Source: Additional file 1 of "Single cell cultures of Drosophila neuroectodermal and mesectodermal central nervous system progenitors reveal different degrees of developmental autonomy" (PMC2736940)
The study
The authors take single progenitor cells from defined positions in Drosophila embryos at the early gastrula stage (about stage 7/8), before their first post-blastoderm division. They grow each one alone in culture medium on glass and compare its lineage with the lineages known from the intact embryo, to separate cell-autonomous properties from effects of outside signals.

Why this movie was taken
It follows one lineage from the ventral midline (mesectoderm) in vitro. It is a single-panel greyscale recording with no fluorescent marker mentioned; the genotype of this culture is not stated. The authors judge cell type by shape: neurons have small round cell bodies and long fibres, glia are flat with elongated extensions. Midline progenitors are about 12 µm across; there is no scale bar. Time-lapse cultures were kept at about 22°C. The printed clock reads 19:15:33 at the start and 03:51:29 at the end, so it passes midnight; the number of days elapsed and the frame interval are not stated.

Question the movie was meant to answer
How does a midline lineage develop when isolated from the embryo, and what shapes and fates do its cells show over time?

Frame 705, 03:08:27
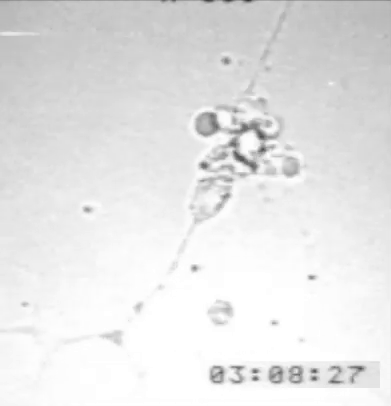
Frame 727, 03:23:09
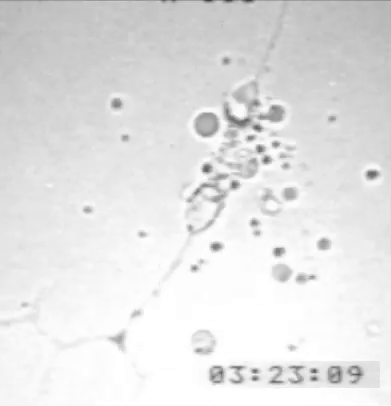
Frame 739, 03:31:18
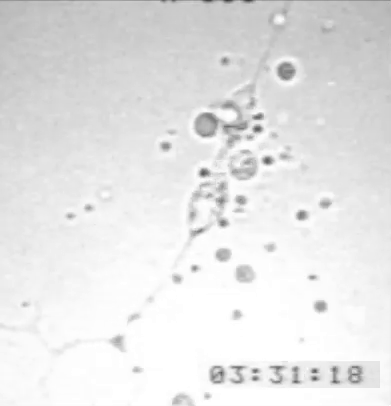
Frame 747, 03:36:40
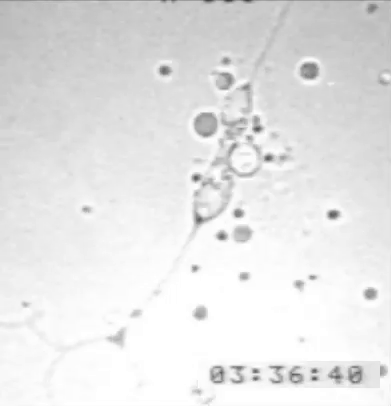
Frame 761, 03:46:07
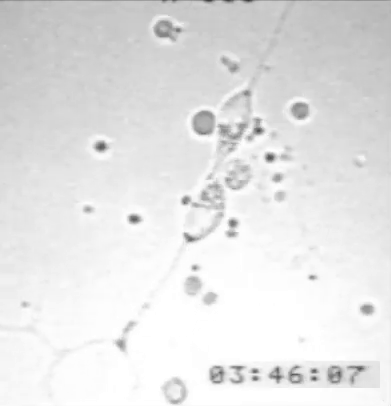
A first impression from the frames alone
One member of a clone of about three cells fragments while both fibre-bearing members persist. Seen: the broad middle cell rounds at about 02:40, blebs from about 02:48 and breaks into spheres between about 03:13 and 03:23. The flanking cells keep outlines and fibres to the end. Onset is roughly five hours after the observed furrow. Established: some midline glia die in the embryo without axon-derived EGF-receptor ligand. Inference: selective programmed death in an isolated clone. Damage, or squeezing after the bodies gathered into a cluster shortly before, remains possible.

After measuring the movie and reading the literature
One of three isolated midline cells dies
In a small family of fly nerve-cord midline cells grown alone on glass, one of three cells balls up and breaks into particles while its two siblings keep their shape and fibres; the paper already reports and pictures this event as programmed cell death.

What cannot be tested comes first: the movie carries no death marker, no fate marker and no stress control, so cause and cell identity stay open.

The movie follows one ventral midline progenitor of the fly embryo, grown alone. It becomes a small chain of cells; two ends draw out long fibres, while the part between stays broad with a lower-right prong. The first reader noticed that this broad member breaks up while the fibre-bearing ones remain. That is correct for 1 of 3 cells in this clone, the number three resting on outlines and the paper's legend.

The prong withdraws and the cell rounds at about 02:35-02:40, is dark and lobed by 02:43-02:52, forms a rosette of spheres by 03:07 and sheds free spheres from about 03:11-03:19. Median texture over the cell goes from 18 to 32, and the coarse count of dark particles later goes from 12.5 to 24. Texture in the sibling boxes rises too, since debris enters them, so survival of the siblings is judged by eye: both keep outlines and fibres at the last frame, about 30 min after the spheres disperse.

The other midline movie shows the same by eye, making 2 of 2, though both were published to show death. There the dying cell had moved away from its siblings, which argues against squeezing as a general cause. A box measurement in that movie failed to mark the visible break-up and is not counted. The neuroectodermal movie was not scored.

The best explanation is apoptosis of one member. The shape changes are seen; the pathway in this cell is inferred. Stress as the trigger is not excluded. Loss of Spitz support for midline glia is known in the embryo but untested here.

The source paper reports this event. Figure 2B is taken from this movie, with an arrow on the dying cell at 02:39:47 and 02:40:55. The text counts such deaths in 11 of about 50 cases, starting at 2.5-14 h, adds TUNEL in other clones, and declines to say which cells die. The caption even says that the other two cells take neuronal shape with long fibres. The remaining figures add nothing on death in midline clones.

Little is left over. Free spheres appear some 30-40 min after rounding, against a stated 25 min to fragmentation, which is a matter of definition. The dying cell kept a glia-like form, in one clone only. The finding is real, and already in print.

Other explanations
1. Culture, light or isolation stress as the trigger in one cell (about 25%; could act through apoptosis). For: no stress control; onset spread over 2.5-14 h. Against: 2 of 3 cells survive in both clones, and midline death is known in vivo. Not tested.
2. Squeezing after the bodies gathered (under 5%). For: the lower body retracts into the cluster between about 00:54 and 01:53, about 45-100 min before rounding. Against: in file 2 the dying cell had moved away from its siblings.
3. Necrotic lysis (about 5%). Against: spheres form and separate in order, without sudden swelling or loss of contrast.
4. Mitosis mistaken for death (under 1%). Against: many unequal particles.
5. Focus or video artefact (under 1%). Against: particles separate over 25 min or more.

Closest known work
Nearest: PMC2736940 (opened; the source): the same event in the same movie, named and illustrated as programmed cell death; nothing of the main claim is left as new. PMC3203113 (opened at passages): in vivo, posterior and some anterior midline glia die, and survivors need Spitz from axons, which keeps Hid inactive. Same: death among midline cells. Different: embryo, identified glia, not an isolated clone. PMC5332939 (opened at passages): EGF signalling and survival in general, no isolated midline lineage.

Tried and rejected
Duplicate frames and brightness jumps as the source: none. Fixed-box texture as a survivor control: rejected, sibling boxes rise too. Dark-blob count, dark area and SD in file 2: failed to mark a fragmentation that is plain by eye. At frames 2071-2099 the sibling SD rose from 17.0 to 21.6 and the dying-cell SD only from 13.8 to 15.6; blobs rose clearly (3 to 8) only after frame 2201. It is not counted for or against. Particle count in the main movie kept only as a coarse sign. Early frames searched for a missed division: not settled. A conflict with the paper's 25 min: not claimed, as it depends on definition.

